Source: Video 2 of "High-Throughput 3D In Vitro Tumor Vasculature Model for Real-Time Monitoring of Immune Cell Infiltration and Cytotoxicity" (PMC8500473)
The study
The authors build a 3D tumor vasculature model in an injection-molded microfluidic chip. Human endothelial cells (HUVECs), lung fibroblasts and colorectal cancer cells are cultured together in fibrin gel for about 5 days, until perfusable vessels form. Primary human natural killer (NK) cells, expanded from donor blood, are then introduced into the vessels by gravity-driven flow, and several cancer lines are compared.

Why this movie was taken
It is the HT29 case (colorectal line, consensus molecular subtype CMS3). Going by the paper's staining, red is lectin on endothelial cells, green is EpCAM on cancer cells, white is NK cells (CellTrace Far Red) and blue marks dead cells. Fibroblasts have no stated label. Confocal live imaging at 37°C, single panel; the printed clock appears to be hours:minutes, running 00:00 to 22:40, which works out to about 5 min per frame. Scale bar 100 µm. The NK cell dose in this clip is not stated.

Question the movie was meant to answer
How do NK cells behave around the vessels and HT29 cells over about a day, and does the dead-cell signal change, where and when?

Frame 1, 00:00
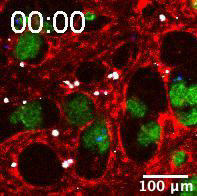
This chip rebuilds the route an NK cell must take to reach a tumour: out of a vessel, across the endothelium and through matrix. HUVECs, supported by unlabelled fibroblasts, have formed a vascular network in fibrin, and lectin outlines broad, interconnected endothelial tracts. The dark, rounded islands between them are most likely avascular gel rather than lumens, because EpCAM-positive HT29 cells sit inside several as compact clusters about 30-60 µm across, while others hold no visible tumour cells.

From other work, NK cells adhere to endothelium through selectins and integrins, crawl, cross it, then read activating and inhibitory ligands on a target. If activation wins, they release perforin and granzymes at the contact. The experiment asks how much of that sequence happens here.

At the start, NK cells are sparse and almost all lie on lectin-positive tracts, singly or in groups of two or three, consistent with recent delivery through the vessels. Most are round, though one or two look elongated; whether they are crawling, arrested or drifting needs later frames, and a single view cannot separate inside a lumen from above or below it. Most tumour clusters have no NK cell touching them. Dead-cell signal is already present in one central HT29 cluster and a few scattered spots, so some death predates any killing we might see.

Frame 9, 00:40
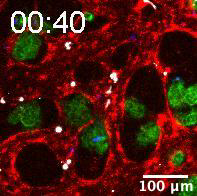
The NK cells have split into two behaviours: some stay round and hold position, while others polarise and crawl. This answers the earlier question, because shape change, pauses and differing directions fit active motility better than drift. A cell above the upper-right island stays round until 00:10, stretches to nearly 40 µm with a thin trailing process by 00:30, and by 00:40 has crawled about 40 µm away from that island, curving past a small dark island at the field's edge. The central triplet breaks up by 00:20, leaving one round cell. Nearby, two small round cells lying beside each other also polarise, one to about 30 µm, and shift a few tens of micrometres toward the oval island. Such shapes probably reflect actin pushing at the front and myosin retracting a trailing uropod.

The movers stay over endothelial tracts, so the vessels seem to guide them, but luminal crawling and exit remain indistinguishable. HT29 clusters keep their form, and the central one's dead-cell signal persists without clear spread. A small dead spot beside the lower NK pair lies outside the tumour clusters, and its cell type is unknown. No NK attack on HT29 is evident yet.

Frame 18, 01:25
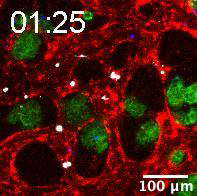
The NK cells now look like cells switching between states, rather than two fixed classes. The ragged, round cell beside the upper-left island appears to polarise within 10 min, forming a curved process about 40 µm long along its margin, and then leaves. A compact cell below that island probably covers some 85 µm in 15 min, then nearly stops by 01:20, so a round outline need not mean arrest. Brief adhesion, turning and release would fit this searching behaviour.

One elongated cell lingers along the oval island's edge, near an HT29 cluster, from about 00:55 to 01:10, then heads back toward the centre. It probably never made a stable killing contact, though depth is unresolved. Several other NK cells, including the lower pair, stay almost in place.

HT29 clusters remain intact. The central dead-cell signal shrinks, perhaps through focus or dye loss, while a spot over upper endothelium sharpens. An NK cell passes beside it around 01:00, but that spot was already present, so it is not evidence of killing.

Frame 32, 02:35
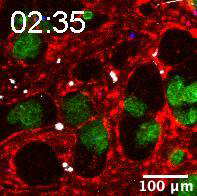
The NK cells still search rather than attack: a mobile minority moves between longer-lived resting sites. One cell, last seen near the HT29-containing oval island, runs down the endothelial strip beside the lower HT29 cluster from 01:35 to 01:50, covering roughly 130 µm at about 9 µm/min, and passes the tumour without stopping. A second NK cell brushes the round cell below the small empty island at 01:35 and is beside the central-left HT29 cluster by 01:40. It, or a successor, stays within a few tens of micrometres of HT29 until 02:15: at the oval island's edge at 01:45-01:50, stretched between two clusters at 02:00, round at 02:10. That looks like brief sampling followed by release, although identity and depth are uncertain between frames.

The round cell itself keeps its position, which suggests adhesion or confinement. The lower pair partly separates, so cell-cell contacts also loosen. By 02:35 an NK cell is at the upper-right island, probably the sampling cell after it passed the central body, and others appear on the left tract.

HT29 clusters keep their outlines. The central dead-cell signal declines steadily to background by about 02:15, while the upper endothelial spot persists, so NK killing is still not evident.

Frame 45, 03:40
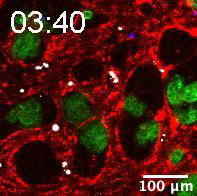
The NK cells still patrol, and their contacts with HT29 stay brief. At 03:10 one lies at the upper margin of the central-left HT29 island and another at the edge of the left one. Both sites are empty by 03:20, too short a stay to suggest a stable cytotoxic synapse, though depth still leaves real contact unproven.

By 03:20 an NK cell, perhaps the first of these, is above the small empty island. It polarises with a trailing process by 03:30, then probably crawls about 50 µm to join a slower cell below the upper-left cluster by 03:40. Pauses alternating with runs fit the switching seen before.

The bright elongated body in the central tract stays put for 65 min, so elongation alone does not mean crawling. Its notched outline suggests two adherent or confined cells.

HT29 clusters remain intact. The upper endothelial dead spot persists unchanged as an NK cell passes at 03:10, and no new death follows these encounters.

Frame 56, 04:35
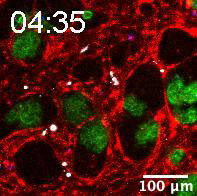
The NK cells keep searching, and contact with one another or closeness to HT29 does not hold the mobile ones. The pair below the upper-left cluster separates by 03:50. One member probably crawls along the upper margin of the small empty island, covering about 50 µm from 04:00 to 04:10. It slows near the far corner around 04:15, then turns back by 04:35. Slowing before reversal fits a cell rebuilding its actin-rich front in a new direction, and is hard to explain by flow.

Another NK cell reaches the upper edge of the central-left HT29 island at 04:00. A cell, probably the same one, is past its lower edge by 04:10, then near the lower pair at 04:25. This looks like passage rather than stable engagement.

The large round cell nearby barely moves. The central elongated body now resolves into lobes, probably three, so it is more likely a group of adherent or confined cells than one elongated cell. HT29 clusters stay intact with no new dead-cell signal; the upper endothelial dead spot is dimmer at 04:35, though one frame cannot establish loss.

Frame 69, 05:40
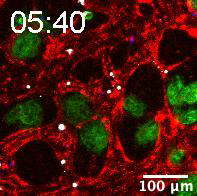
The NK cells loosen their resting groups while a few keep patrolling, and one tumour margin now gets longer attention. The central body opens from about 04:50 into three round cells, separate by 05:10-05:15. Weakening adhesion between neighbours or release from a tight space would explain this better than division, since the lobes were already visible. The lower pair also separates, from about 25 to 55 µm. The large round cell creeps roughly 15-20 µm while a mobile NK cell touches it at 04:45 and another visits at 05:10, so low motility is not complete arrest.

A polarised cell heads toward the small uppermost HT29 cluster. NK cells lie beside that cluster from 05:05 to about 05:30, perhaps different individuals, which fits repeated sampling rather than one proven synapse. Elsewhere, a rapid crawler probably passes the upper-left cluster by 05:30 and turns away.

HT29 clusters stay intact. A bright dead-cell flash over the lower oval-island cluster at 05:00 lasts a single frame, too short for a dying cell that stays in place, so drifting debris or an artefact is likelier. The upper endothelial dead spot persists but keeps dimming, to roughly half its earlier strength, which fits a dead cell losing dye or leaving focus.

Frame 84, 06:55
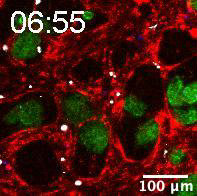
The NK cells continue to patrol, and the interval is best explained by one fast crawler making a wide circuit. The cell right of the upper-left HT29 cluster probably reaches the small empty island by 05:50, enters the central tract by 06:05 and doubles back. A cell on this route is at the upper edge of the central-left HT29 island at 06:30, has a tail by 06:40, and nears the left limit by 06:55. If it is one cell, it averages 4-8 µm/min; the looping path favours active crawling over flow, and HT29 proximity does not stop it.

NK cells now also flank the upper-left HT29 cluster. One hugs its right margin from 06:40 to 06:55, moving about 30 µm, more like surface scanning than a fixed synapse. Another elongated cell reaches the small lower-right cluster.

HT29 clusters stay intact. The upper dead spot shifts about 20 µm between 06:20 and 06:40, so it is probably a loose dead cell or fragment rather than anchored endothelium.

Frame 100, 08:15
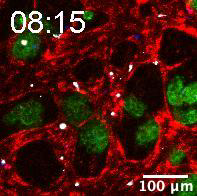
The NK cells now extend their search beyond endothelium, and one HT29 cluster shows the first candidate killing event. At the upper-left cluster, the scanning NK cell lies over the right-hand tumour cells at 07:00 and probably wanders across the cluster until 07:30. An NK cell overlies its upper right part at 07:40 and touches its right margin at 07:45. A faint dead-cell signal emerges beside that NK cell at about 07:45, within some 10 µm, and strengthens by 08:15 after it leaves. Another NK cell overlies the cluster at 08:10-08:15. NK cells were therefore at the site both about 45 min before the signal and as it appeared, which fits a lethal hit followed by membrane failure, but does not say which visit mattered. Unrelated death remains possible because depth, synapse and granule release are unseen, and the rest of the cluster stays intact.

An elongated NK cell lines the right wall of the oval island at 07:20; probably the same cell is inside its lectin-free space by 07:50-08:00 and at the opposite wall by 08:05. This suggests movement through matrix, so mobile cells are not confined to endothelial tracts. The vessel crossing itself was not resolved.

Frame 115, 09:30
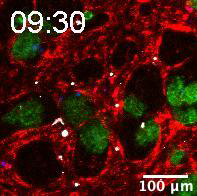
The NK cells now press their search against HT29, and a second cluster gains dead-cell signal after their visits. At the central-left cluster's upper edge, an NK cell sits from 08:20 to about 08:50, briefly with another nearby. Dead-cell signal emerges where it sat at 08:55, as that cell slides off down the left margin, and persists to 09:30. From about 09:15 a fainter spot appears at the left margin, where the sliding cell had been at 09:05. The repeated contact-then-death order, here within minutes to half an hour, strengthens the case for lethal hits on edge cells. Both spots lie at the rim or outside strong EpCAM, so a dying NK, endothelial or stromal cell remains possible.

At the upper-left cluster, NK cells visit the dead region between 08:20 and 08:40. A second dead spot appears just outside the cluster by 08:30-08:35, about 15 µm from the first.

Another NK cell, probably one that crossed the oval island, passes over its upper HT29 cluster at 08:50-08:55, reaches the lower one by 09:05 and stays at least 25 min without death signal there: firmer engagement, but not yet killing. An NK cell inside the large empty island at 09:05 adds support for movement through gel. The dead spot over upper endothelium fades to background by about 08:45, so dead-cell signal here can also be lost.

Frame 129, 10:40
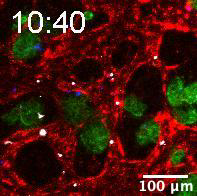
The NK cells now engage HT29 longer but still let go, so long contact need not be permanent. The NK cell on the lower oval-island cluster stays until 09:55, about 50 min in all, stretches above its upper edge at 10:05 and is gone by 10:15. By about 10:30 a faint dead-cell trace appears where it had sat; it is still too weak to call death.

Another, probably a single cell, works along the left margin of the central-left cluster from 09:40 to 10:15, then crosses the gap to the left cluster by 10:40. NK cells also visit the upper-left and right-hand clusters, which keep their form.

Existing death signals persist. The faint spot at the central-left margin shifts about 20 µm toward the brighter one, so it is probably a loose dead cell or fragment rather than a tumour cell fixed in the cluster. A weak new spot over the left endothelial tract, present from about 09:50, is unidentified.

The large round NK cell, nearly static for hours, shifts about 36 µm in a single 5 min step between 09:45 and 09:50 while remaining round, then stops again. Its arrest was reversible, but sudden release or passive displacement fits as well as crawling.

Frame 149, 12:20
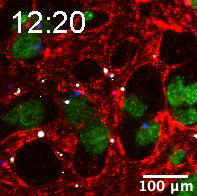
The lower HT29 cluster in the oval island now gains a clear dead-cell signal, making delayed NK killing plausible. The faint trace at its upper left edge strengthens from about 10:50, is distinct by 11:15-11:45 and levels off near 12:00. The signal lies within one cell diameter of where an NK cell rested from 09:05 to 09:55, and no NK cell is seen there as it rises. The first trace thus follows contact start by about 85 min and release by about half an hour. In other work, activated NK cells stay conjugated to targets for about an hour on average (PMC3945532), so a 50 min stay is long enough for a normal engagement. Such a lag fits apoptosis triggered by granzymes or death receptors with late membrane failure, and timing alone cannot separate these. Spontaneous death or an unseen contact remains possible, and most of the cluster keeps its EpCAM signal.

Other NK cells keep sampling. From 11:15 to 12:05, one or two work along the left side of the upper-left cluster without its dead region spreading. The left cluster has NK cells over or beside it for most of 10:40-12:10, up to three at once, without a death signal yet. NK cells also cross the gap from it, and one reaches the upper margin of the central-left cluster by 12:20, near the persisting dead spots.

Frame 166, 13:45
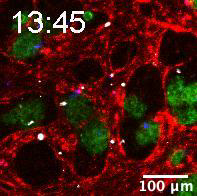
The NK cells combine prolonged contact with continued patrol, but still without an immediate kill. One stays at the upper-left rim of the central-left HT29 cluster throughout these 85 min, shifting only slightly and elongating at 13:15 and 13:45, so it is probably alive and probing. No new death appears beside it; given the earlier lag, that does not yet mean HT29 has resisted.

In the oval island, an NK cell reaches the already dead edge of the lower cluster at 13:00, elongates there at 13:15 and is near the right wall by 13:30. The dead signal does not spread, which fits either inspection of a dying target or chance passage.

A faint dead-cell signal emerges from about 13:15 inside the HT29 cluster below the central-left one. An NK cell rests at its right margin, but some 30 µm away, so cause is unproven.

Another NK cell appears to pass the dead spots above the central-left cluster at 13:00, then crawls about 4 µm/min up the endothelial tract, though cells could swap identity here.

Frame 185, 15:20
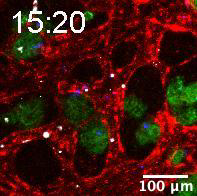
The NK cells press onto the two left-hand HT29 clusters, while the only HT29 death signal that clearly strengthens lies away from these visits. At the upper-left cluster, an elongated NK cell approaches by 14:15-14:30, two occupy its left margin by 15:05, and one overlies tumour cells with an irregular outline at 15:20. This fits crawling followed by surface probing; the older dead region does not clearly spread. NK cells overlie the left cluster almost continuously from 13:45 to 15:00, two of them at 14:50, when one lies in its outer lobe, yet no death appears there. Given the earlier lag, neither encounter can be called a failure.

The NK cell at the central-left rim lets go by about 14:00, lingers in the gap, and probably reaches the endothelial tract below by 15:20, so its long contact was reversible and has produced no death so far.

The faint signal inside the cluster below becomes distinct by 14:50 and stays, making real membrane failure likelier than flicker. The nearest NK cell remains at its right margin, some 30 µm away, so spontaneous death or an earlier hit remains possible. A second, weaker dead spot builds from about 14:30 at the margin of the small lower-right HT29 cluster, with no NK cell beside it.

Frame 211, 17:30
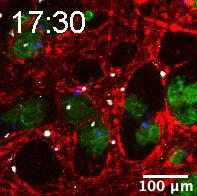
The NK cells keep re-engaging HT29 clusters, most visibly the central-left one, whose earlier visitor let go. NK cells are at its lower edge at 16:05 and left margin at 16:45. Two overlie tumour cells at 17:10; by 17:30 one remains while another, probably the second, reaches the cluster below. This fits crawling from one cluster to the next rather than lasting commitment, although depth leaves contact unproven. The central-left cluster shows no death within its EpCAM signal yet. An NK cell also crosses the cluster below from 16:00 to 16:10, passing close to its dead spot without spreading it.

At the left cluster, NK cells lie in the outer lobe around 15:20-15:30 and overlie tumour cells at 15:40 and 16:25, with one near the lower edge at 16:05. A dead-cell spot appears by that margin from about 17:05, some 20 µm from that position. Delayed killing is possible, but a spot outside strong EpCAM could equally be another cell type.

In the oval island, another small dead spot emerges by 17:15 in the gel between the two HT29 clusters, again of unknown identity. An NK cell overlies the lower cluster at 16:25 but is gone by 16:45. Above the central-left cluster, a round NK cell stays beside the dead spots throughout, with a small dead-cell signal against its edge in the first part of the interval; failing health of this cell would explain both, but adhesion or confinement near debris remains possible.

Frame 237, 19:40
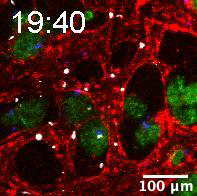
The left HT29 cluster now shows death within its own EpCAM signal, making delayed killing there more plausible. A dead-cell signal is faint in its outer lobe by about 18:20-18:30, clear by 18:50 and strong by 19:20. It lies about 40 µm from the marginal spot seen at 17:30, which persists. An NK cell works this edge as the signal rises, beside the marginal spot at 18:10-18:15 and about 30 µm from the new one at 18:30, but none is seen at the new site as it starts. Visits to the lobe itself at 14:50-15:30 came about 3 h earlier, so a slow hit, a nearby recent one, or spontaneous death all remain possible. The signal partly weakens by 19:40.

NK cells also gather around the cluster below the central-left one. One overlies it at 18:55, one nears its dead spot at 19:20 and one lies against that spot at 19:40. That death predates them by hours, so they may be inspecting a dying target or probing its neighbours.

In the oval island, one or two NK cells overlie or touch the lower cluster from 17:55 to about 18:30, one on its dead spot at 18:25, and have left by 18:40 without clear spread of death. The separate dead spot in the gel above it strengthens and rounds up.

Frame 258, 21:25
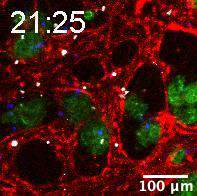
The NK cells now converge on the HT29 cluster below the central-left one, but disperse without widening its death. One leaves the dead spot by 20:00, several irregular NK cells overlie the cluster at 20:15, and a strongly curved one bends over its left side at 20:30. By 21:25 only one remains clearly over tumour. Such shapes fit active probing, and the confined dead signal suggests that shared attention need not kill neighbours quickly.

At the left cluster, the outer-lobe signal dims, then a distinct bright dead spot appears about 10 µm above it by 20:30, beside an NK cell that works around this lobe until 20:45. A rapid hit is possible, but the spot lies outside strong EpCAM, so its cell type is uncertain and the NK cell may have met debris. Another spot grows from about 19:40 in the gap beside the central-left cluster, again unidentified.

An NK cell crosses oval-island gel by 20:15, and one reaches the upper HT29 cluster at 21:10. Two small dead spots lie between the oval clusters: the older one from about 17:15 and a second, near the upper cluster's lower edge, distinct from about 20:00. The large round NK cell moves about 36 µm between 20:15 and 20:30, most of it in one step as another NK cell touches it, then slows, so its arrest is again reversible.

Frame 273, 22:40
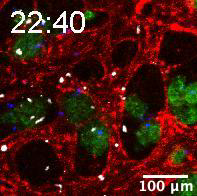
The NK cells end the day still moving from cluster to cluster, now concentrated on two left-side HT29 clusters. NK cells overlie or flank the upper-left cluster almost continuously from 21:35. At 21:40, 21:50 and 22:30 an NK cell lies on or beside its old dead region, which does not spread. At the left cluster, one clear NK cell at 22:00 becomes about four by 22:40, two lying side by side over the tumour's lower edge. Local chemokines or retention could explain this, but so could chance, and the late arrivals leave no time for delayed death to show.

NK cells also change shape inside the oval and lower-left islands, strengthening the case for migration through gel.

Established dead spots persist without clear spread, including the two small ones in gel between the oval clusters. A further dead-cell signal appears inside the right-hand HT29 mass from about 21:30 and stays to the end, with no NK cell seen on it as it starts, so not every death here follows a visible contact. Overall, HT29 loses isolated cells, some within minutes to hours of NK visits and some with none seen, while its clusters survive. This fits slow, partial killing, though without an NK-free control spontaneous death remains possible.

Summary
NK cells in this chip search in run-and-pause fashion, first along the vessels and later also in the tumour-bearing gel. At 00:00, nearly all lie over lectin-positive endothelium. By 00:40, mobile cells stretch, crawl, turn and stop, at up to about 9 µm/min, as expected of actin-driven motility rather than flow. Encounters with HT29 are brief until about 07:00. NK cells then overlie the upper-left cluster, and one crosses the oval island's lectin-free gel by 08:05, so some probably left the vessels, although no crossing of the endothelium was resolved. Cells inside gel stay rare, about one per frame at 16:00-20:00, and rise to about three in the last hour.

Dead-cell signal emerges in the upper-left cluster at about 07:45, at the central-left rim at 08:55, at the lower oval-island cluster's edge from 10:30 (clear by 11:45) and in the left cluster from 18:20-18:30. The lag after NK contact varies: an NK cell was at the upper-left site 45 min before and again as the signal rose, had just left the central-left rim, and had left the oval cluster about 30 min earlier; visits to the left cluster's outer lobe came about 3 h earlier. Such timing fits killing by granzymes or death receptors, but neither was imaged. By 22:40, NK cells lie over several clusters and islands, and about four gather around the left one. All the main HT29 clusters survive.

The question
The movie answers it partly. The NK behaviour is clear: 00:00 shows them over endothelium, 09:30 shows one at an oval-island tumour, and 22:40 shows several over tumour and gel. Dead-cell signal does increase locally: compare 03:40 with 09:30 (upper-left), 15:20 (oval island) and 22:40 (left). Resolved dead spots rise from about 4 near 07:00 to about 15 near 21:00, yet only about three then lie on EpCAM; the rest sit at rims, in gel or over endothelium and are of unknown cell type. Spots also disappear, as over the upper endothelium by about 08:45, so they do not simply accumulate.

The cluster below the central-left one needs care. It already had two dead foci at 00:00, which were gone by about 02:15; a spot returned between their old positions from 13:10, so an old corpse re-entering focus is as plausible as new death. Some later spots, at the lower-right cluster from 14:30 and in the right-hand mass from 21:30, arise with no NK cell seen on them. Causation therefore remains unproven without resolved contacts and an NK-free control. In the companion wide-field movies, dead signal stays sparse in HT29 clusters but becomes conspicuous in several SW48 and LoVo clusters by about 22 h, which fits HT29 being the more resistant line, though these movies also contain NK cells and are not controls.

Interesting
1. *Death follows departure.* At the lower oval-island cluster, an NK cell stayed about 50 min and left by about 10:00; a dead-cell trace appeared there by 10:30 and became distinct by 11:45. This could mean slow apoptosis or accumulated sublethal hits. Confidence: low to moderate. Test with caspase and granzyme reporters in HT29, perforin or death-receptor blockade, and NK-free chips.

2. *Arrest is reversible.* A large round NK cell barely moved for hours, then shifted about 36 µm in one 5 min step at 09:45-09:50, with another burst at 20:15-20:30 as a second NK cell touched it. Release from adhesion, passive displacement or waking from a resting state could explain this. Confidence: moderate for the movement, low for the cause. Test with integrin blockade, calcium imaging and z-stacks.

3. *NK cells gather late at one tumour.* The left cluster went from one clear visitor at 22:00 to about four by 22:40, after death appeared there. Dying cells or earlier NK cells may release attractants, but the same cluster drew up to three visitors near 12:00, before any death, so chance or a favoured route is also plausible. Confidence: low. Test by comparing arrival rates at live and dying clusters, with chemokine receptor blockade and longer imaging.

